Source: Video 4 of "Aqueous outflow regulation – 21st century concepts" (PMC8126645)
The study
A review of how aqueous humor leaves the eye and how this is controlled. It draws on clinical observation, microscopy and OCT to discuss the mechanics of the trabecular meshwork, Schlemm's canal and neighbouring tissues in health and glaucoma.

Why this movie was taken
To view outflow tissue directly, in fresh unfixed pieces of ex vivo eye under a dissecting microscope. Thin radial slices of the limbus (about 250 µm in the described method) are pinned over a dark background and lit obliquely. A cannula delivers balanced salt solution toward the meshwork; the text also cites this video for gentle suction, so other manipulations may appear. No stain or fluorescent marker is described. The movie is edited, with title and end slides, a labelled orientation image (sclera, cornea, Schlemm's canal, trabecular meshwork, ciliary body, anterior chamber) and, on the opening slide, three unlabelled views below it. Scale bars 200 µm. Species, playback speed and real timing are not given for this file.

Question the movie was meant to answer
Does the trabecular meshwork or the Schlemm's canal lumen change position or shape when a fluid pulse is applied, and what happens when it stops?

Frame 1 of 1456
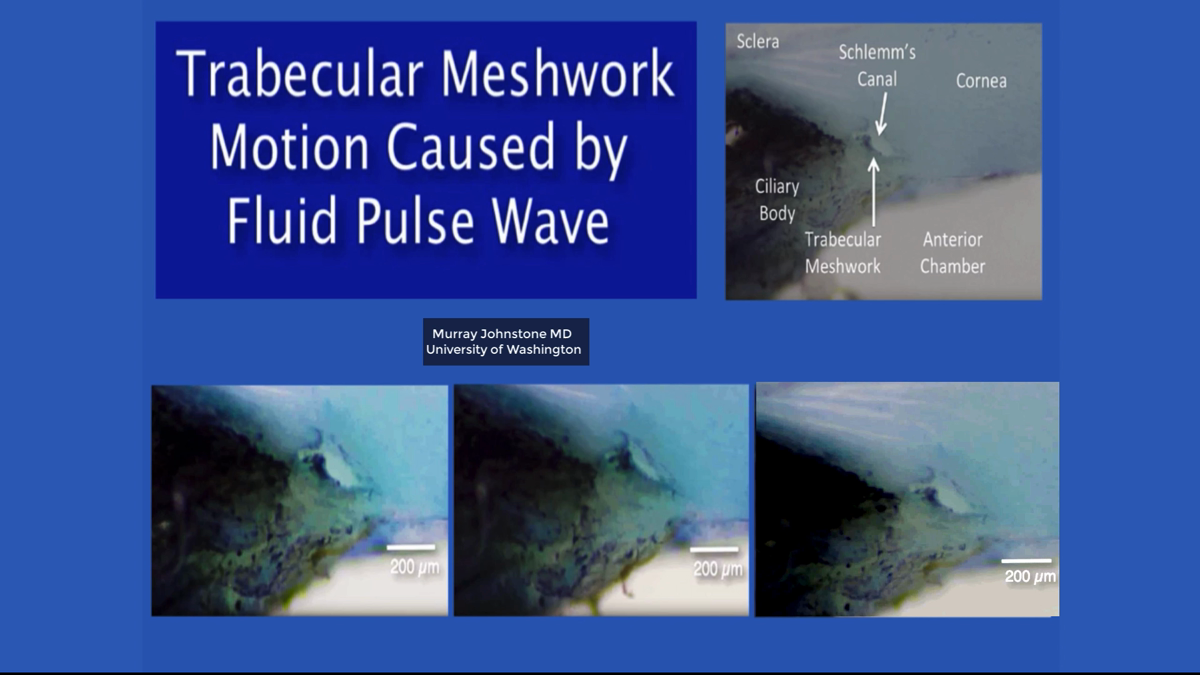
The tissue is the drainage angle of an eye, cut radially so that the aqueous outflow path lies in profile. In a living eye, the ciliary body secretes aqueous humor, most of which leaves the anterior chamber through the trabecular meshwork, a stack of collagen- and elastin-cored beams covered by endothelial-like cells. It then crosses the inner-wall endothelium into Schlemm's canal and drains through collector channels to the veins. Other work shows that the meshwork is compliant: chamber pressure pushes it outward toward the stiffer corneoscleral wall, and its elastic recoil helps reopen the canal. The experiment asks whether a fluid pulse moves this inner wall and whether it springs back. The excised slice has no heartbeat, circulation or normal pressure gradient, so fast movement would mostly report passive mechanics.

On this title slide, the canal appears as a pale, open slit roughly 200 µm long, between the corneoscleral wall and the meshwork, which widens toward the ciliary body, dark with what is probably melanin. The slit looks narrower in the middle lower view than in the left one, perhaps because the meshwork sits closer to the outer wall. With no labels or visible cannula, these views cannot yet be assigned to rest or pulse, and no motion is shown.

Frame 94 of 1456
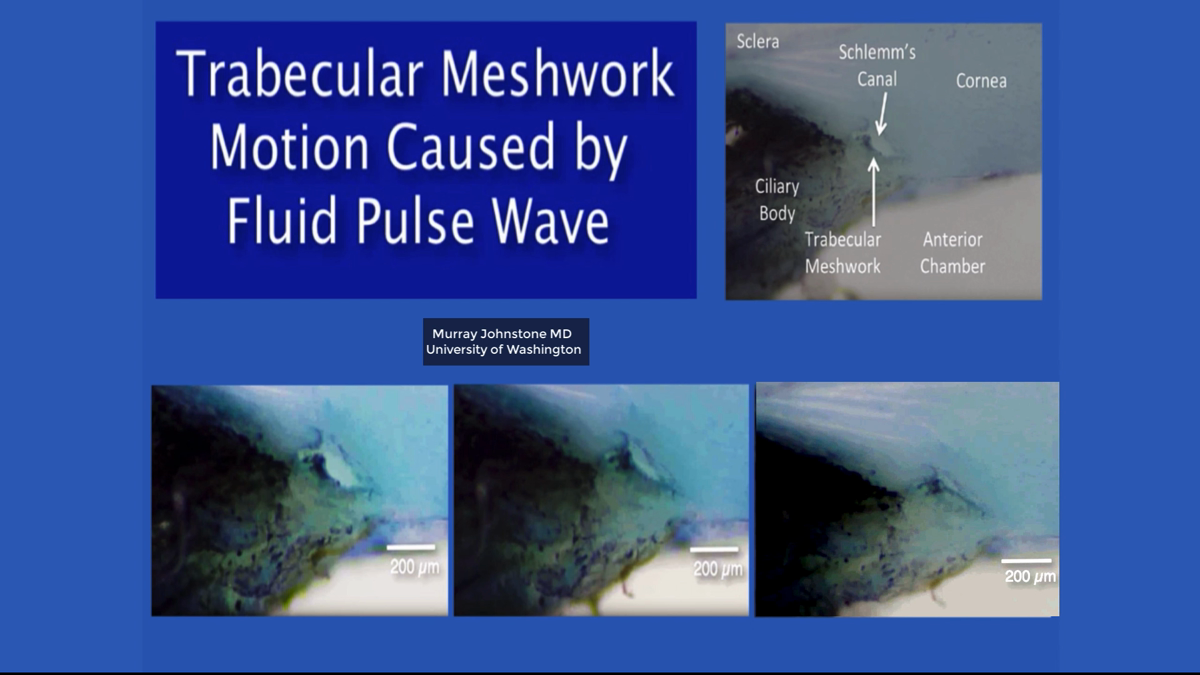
The trabecular meshwork's inner wall moves outward and almost closes Schlemm's canal. In the right-hand view, which now proves to be a running clip, it advances in five steps, each held for about 20 frames. The lumen starts about 65 to 70 µm wide at mid-canal, is still about half open around frame 47, is below about 20 µm from frame 64 and is a thin slit from frame 85. The corneoscleral outer wall shifts no more than about 15 µm, so the canal loses its lumen because its soft inner wall is displaced, not because the outer wall collapses.

The meshwork does not travel as one body. Brown-pigmented tissue on the chamber side of the cut face moves about 50 µm the other way, toward the chamber, while blurred, deeper tissue beyond it recedes. Fluid spreading the beams apart could do this, and so could tilting of the slice. A pale, blunt object, probably the cannula, appears on the chamber side as the canal nears closure. That fits a load applied there, but no flow is visible and the object may also be pressing on the tissue. Passive deformation is more likely than cell contraction in this excised slice. The two still views match the open and narrowed states. Recoil has not been shown yet.

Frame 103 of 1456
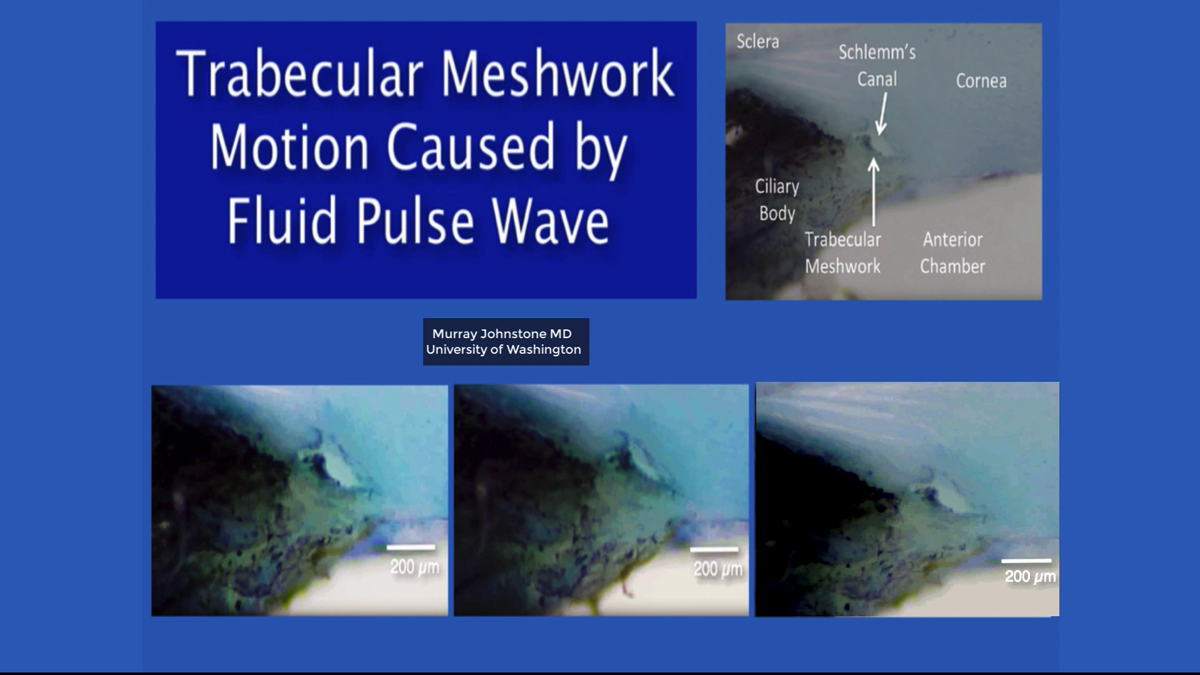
Schlemm's canal is open again, with the meshwork's inner wall back about 65 to 70 µm from the corneoscleral wall at mid-canal. The brown-pigmented tissue on the chamber side of the cut face has moved the opposite way, back toward the canal, and blurred deeper tissue shows beyond it again. The outer wall stays almost in place, so the meshwork again accounts for the change. The pale object in the chamber is gone.

The whole change happens in one step between frames 100 and 103, with no intermediate position, and the restored picture matches the one before closure down to its pigment. The likeliest reading is that the clip has restarted. This pair therefore shows two mechanical states, not the tissue recovering. Johnstone's group reports that the meshwork does recoil when a pulse stops, with distension and recoil taking about 250 ms (PMC10607137). Stretched collagen and elastin could return the wall here too, but this step cannot show that or measure its speed.

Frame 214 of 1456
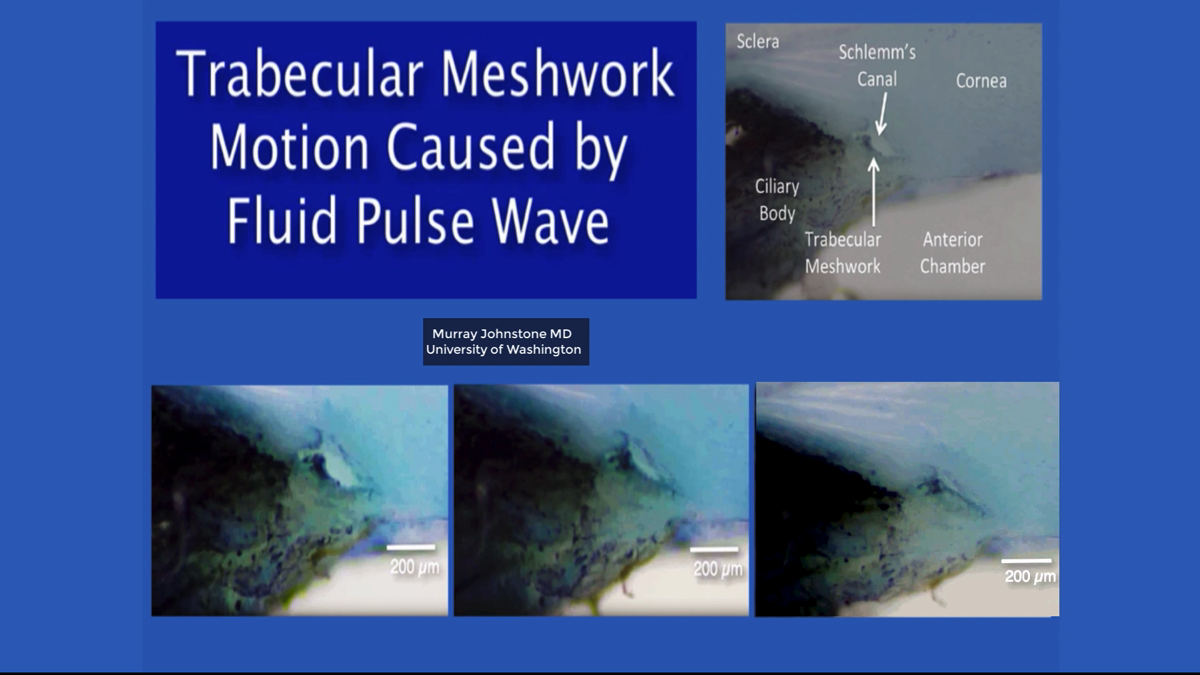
The trabecular meshwork's inner wall moves outward again and squeezes Schlemm's canal from an open lumen to a thin slit. The canal is still wide at frame 121, about 48 µm at mid-canal by frame 145, about half its starting width by frame 163, narrower again at frame 184 and almost shut from frame 205. The inner wall does the travelling while the outer wall holds nearly still. The brown-pigmented tissue on the chamber side of the cut face moves mainly toward the chamber, and deeper, blurred tissue withdraws behind it, so a loose strand becomes exposed in the chamber.

The distance between the inner wall and this chamber-side tissue grows as the canal closes. The meshwork is probably being spread by fluid, with its beams bending and parting, or the slice is tilting under load. The pale object returns on the chamber side near closure. The positions and their order match the previous closure, so this is probably the same event replayed and does not show that the response repeats. In the intact eye, Johnstone's pump model proposes that such outward movement drives canal aqueous into collector channels; this slice's cut canal can't test that.

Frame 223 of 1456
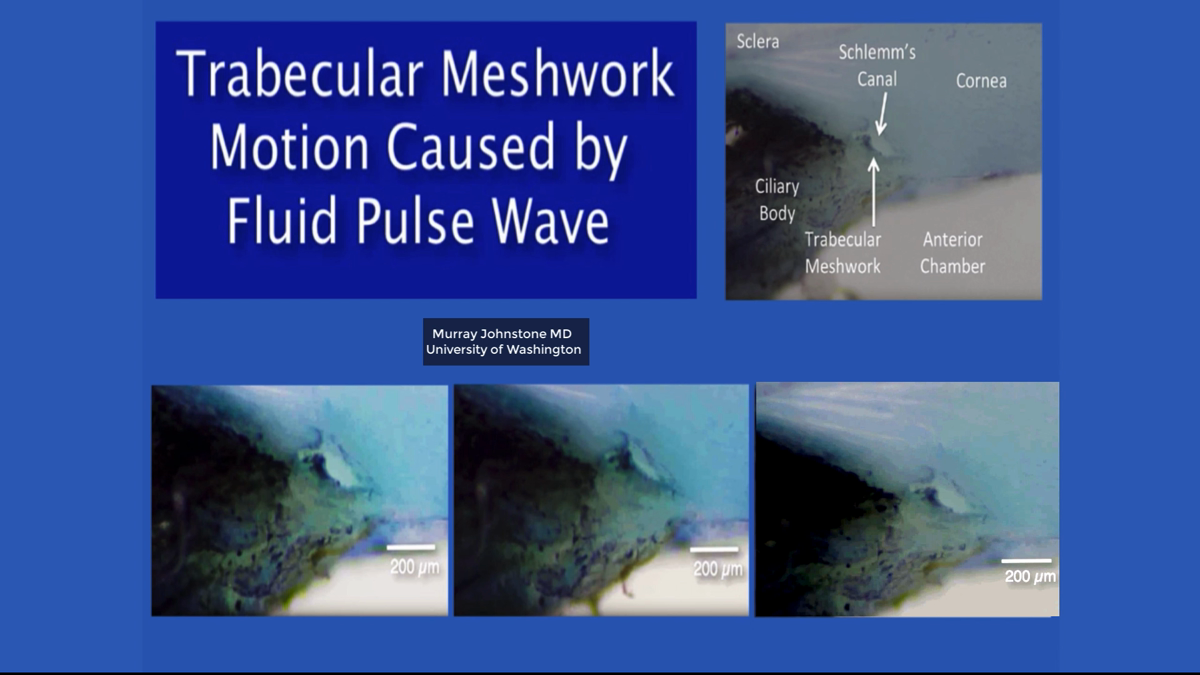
The trabecular meshwork's inner wall is away from the corneoscleral wall again, and Schlemm's canal has gone from a thin slit to an open lumen about 65 to 70 µm across at mid-canal. The separation is greatest along the middle of the canal and least at the corneal end, where the tissue has shifted only about 20 µm. That fits a flexible sheet bowing between anchored margins, with the stiff outer wall holding its shape. The loose strand that lay exposed in the chamber is no longer visible, because the brown tissue it hangs from has moved back toward the canal and deeper tissue shows beyond it.

This reopening comes exactly 120 frames after the last one, again in one step, and restores the same picture as before. The clip is therefore being replayed, and the two closures are one event shown twice. The open state fits an unloaded meshwork, probably set by elastic beams and attachments, but this step is the clip restarting and cannot measure recoil.

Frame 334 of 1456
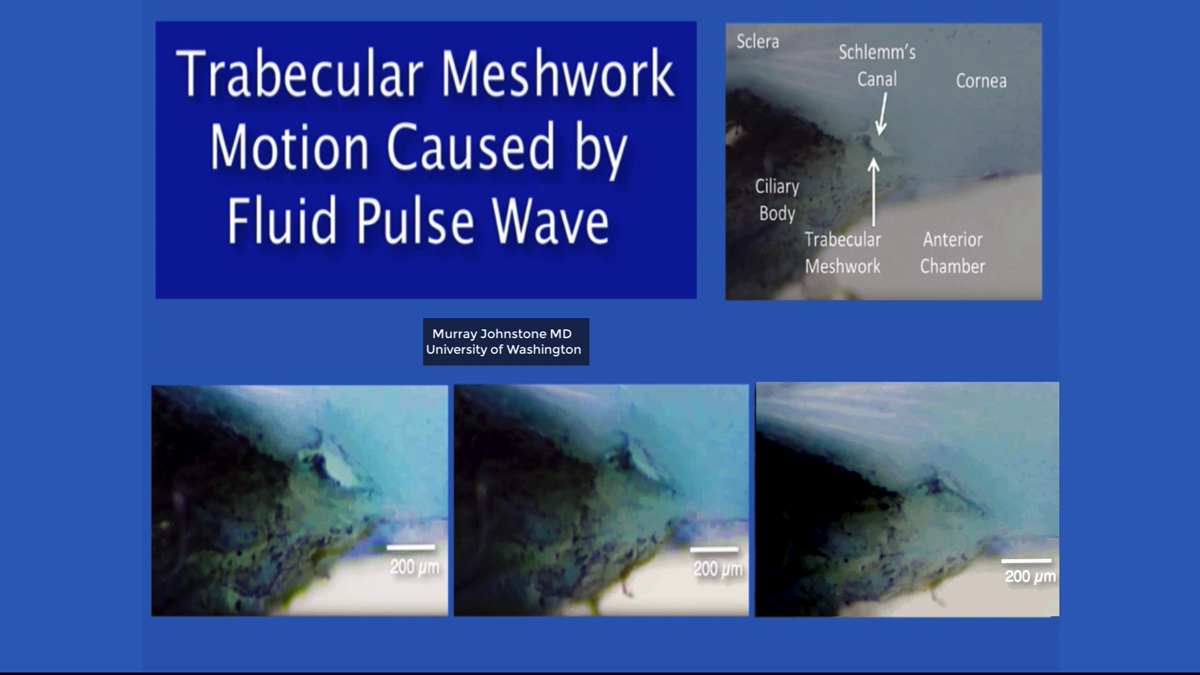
The trabecular meshwork's inner wall moves outward and takes Schlemm's canal from open to nearly shut. The lumen is still wide at frame 241, about 48 µm at frame 279, below about 20 µm by frame 315 and a thin slit from frame 325 to 334. The corneoscleral outer wall and the ciliary body's outer border shift by no more than about 15 µm.

The two sides of the meshwork part as this happens. While the inner wall goes outward by about 60 to 70 µm, brown-pigmented tissue on the chamber side of the cut face moves about 50 µm toward the chamber, and the tissue between them widens. A sheet simply bending or swinging between its attachments would carry both sides the same way, so it cannot be the whole explanation. Fluid spreading the beams would widen the meshwork, as would a tilt that shifts the cut surface against deeper tissue. The blurred deeper tissue withdraws from the chamber at the same time, uncovering the loose strand, which leaves tilt or shear a strong alternative.

The sequence is the same as the last two, so it is a replay and not independent evidence of repeatability.

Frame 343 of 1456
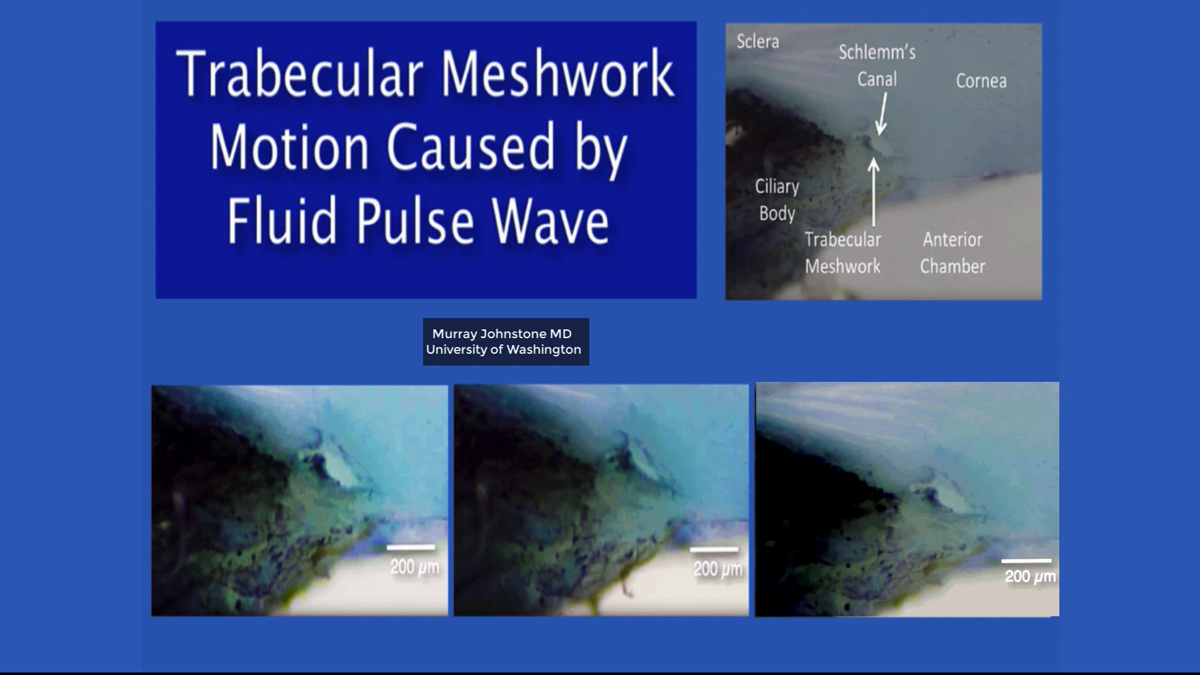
Schlemm's canal is open again, with a lumen about 65 to 70 µm wide at mid-canal where only a slit remained at frame 334. The pigmented tissue along the inner wall has come away from the corneoscleral wall. At the ciliary end a small pale gap now shows beyond this dark tissue, so the lumen reopens on both sides of it. On the chamber side, the brown-pigmented edge of the cut face has moved back toward the canal, bringing it nearer the inner wall, and the loose strand is out of view. The meshwork face thus looks narrower when the canal is open than when it is shut, as expected if its beams are spread under load and settle together without it, or if the slice tilts.

This third reopening again comes 120 frames after the previous one and restores the same picture in a single step, so it is the clip restarting. It adds no independent evidence that the tissue recoils. Elastic beams probably hold the canal open when the load is low, but testing that needs continuous footage of a pulse ending.

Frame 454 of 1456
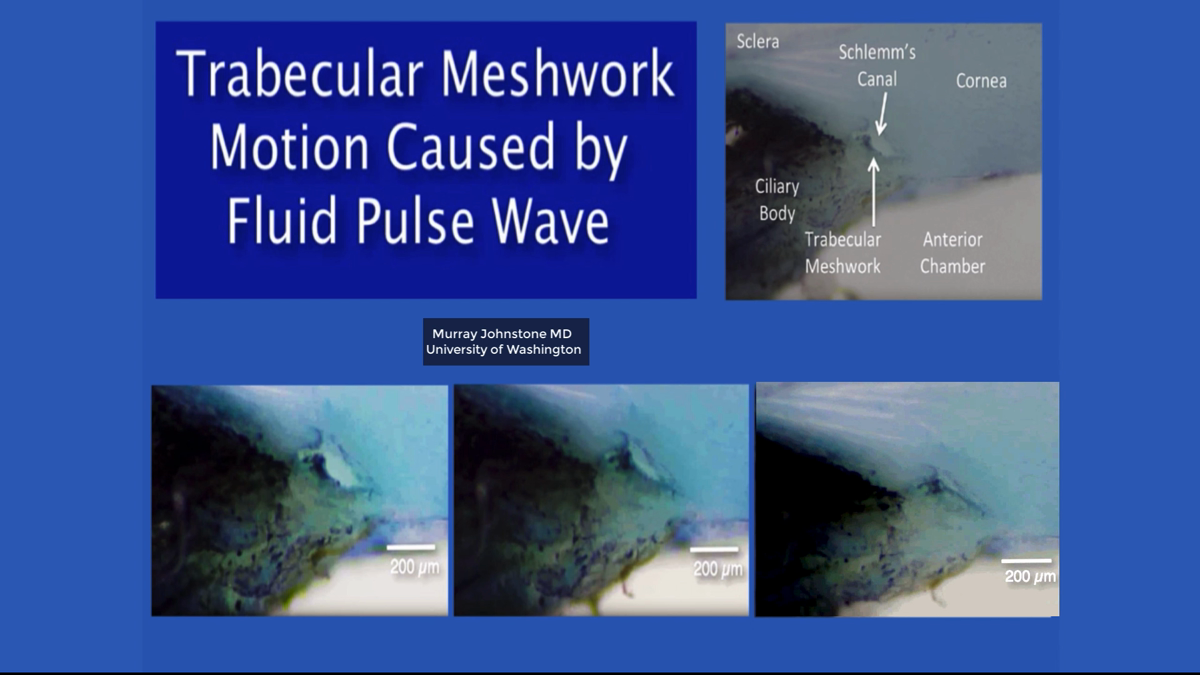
The trabecular meshwork's inner wall again shifts outward and nearly closes Schlemm's canal, and it does so without slowing near the end. At mid-canal the lumen is about 65 to 70 µm wide at frame 361, about 48 µm at frame 399, roughly 35 µm from frame 403, below about 20 µm at frame 435 and a slit from frame 445. The later steps, at roughly 13 to 20 µm each, are at least as large as the first two. Meanwhile the brown-pigmented chamber-side tissue moves toward the chamber, exposing the same loose strand, and the corneoscleral wall stays put.

The wall therefore shows no sign of stiffening as it nears the outer wall; if collagen in the beams is being drawn taut, it has not limited this travel, or the load is still rising. In intact eyes, the meshwork distends progressively into the canal as pressure rises and becomes apposed to the outer wall at higher pressures (PMC5272871), which has been linked to greater outflow resistance, but flow is not measured here.

This is the fourth pass through the same pictures, so it is the same recorded event replayed. It shows how far the inner wall can move, not whether repeated pulses give the same response.

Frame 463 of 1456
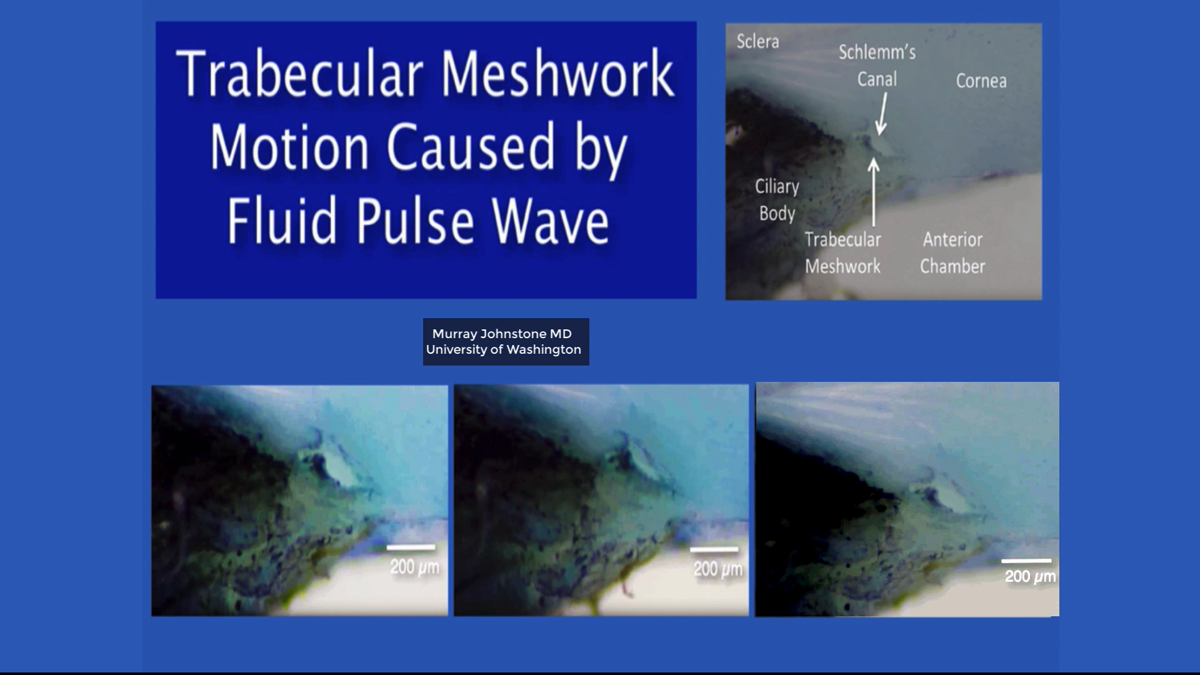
Schlemm's canal is open again, its slit now a tapered lumen about 65 to 70 µm wide at mid-canal. The inner wall has separated most toward the middle and ciliary side and least at the corneal end, as expected of a flexible sheet held at its corneal attachment. The brown-pigmented chamber-side tissue has gone the other way, about 50 µm toward the canal, and the loose strand is hidden, while the ciliary body's outer pigmented border and the outer wall shift only slightly. Because the two sides approach each other, the meshwork is not carried as a body: its exposed face narrows as the canal opens. Beams settling together as fluid leaves would do this, and so would the slice tilting back.

This is the same picture at the same 120-frame spacing, so the clip has restarted. The open shape shows where the inner wall sits at low load, probably set by its elastic beams and attachments, but not how it recoils when a pulse ends.

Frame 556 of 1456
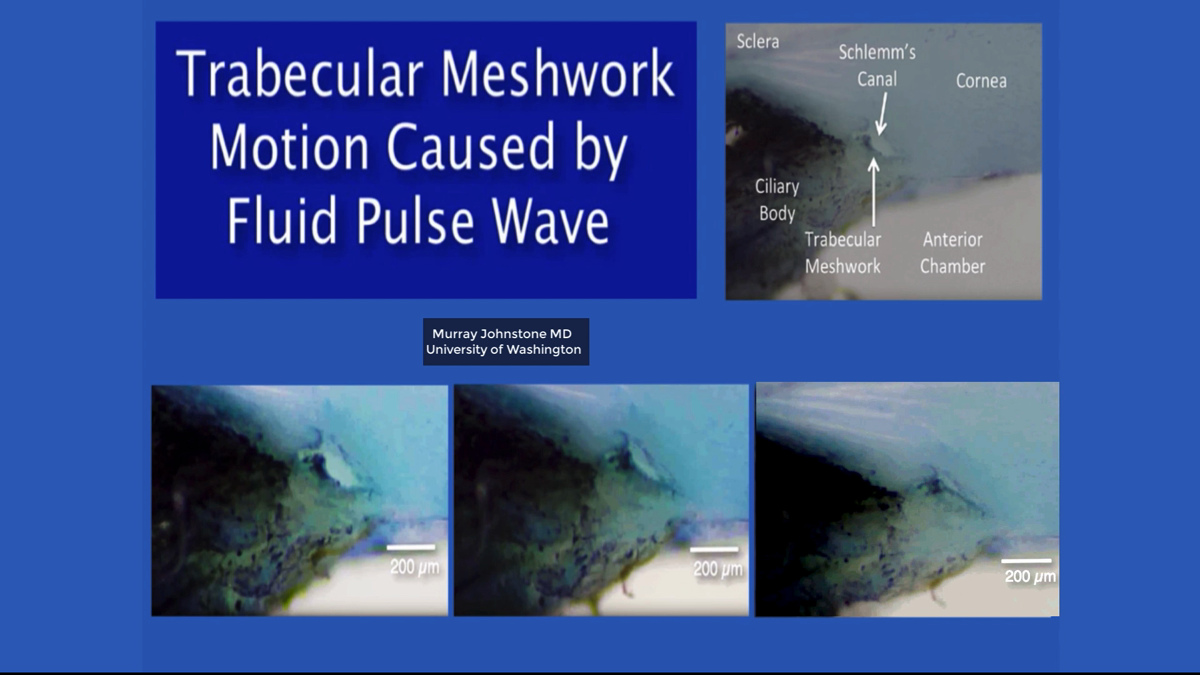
The trabecular meshwork's inner wall moves outward once more and comes almost against the corneoscleral wall, leaving Schlemm's canal a thin slit. The lumen is still wide at frame 479, is about half its open width at frame 509, falls below about 20 µm from frame 529 and is a slit from frame 550. The familiar strand is exposed by frame 509 as the brown chamber-side tissue moves toward the chamber. The corneal end becomes a fine line, while the darkly pigmented tissue at the ciliary end comes to overlap the outer wall, as expected if the sheet is anchored at its corneal margin and meets the outer wall unevenly.

The advance is spread over all the steps and does not slow near contact, so nothing here calls for creep or stiffening collagen. A steadily rising load on a compliant wall would be enough, although without a pressure record the load cannot be separated from the tissue's own response.

The positions are the same as before, but the fully open one is held for only about 6 frames instead of about 20. That is an edit in the replay, not a faster tissue response, and this pass adds no evidence of repeatability or recoil.

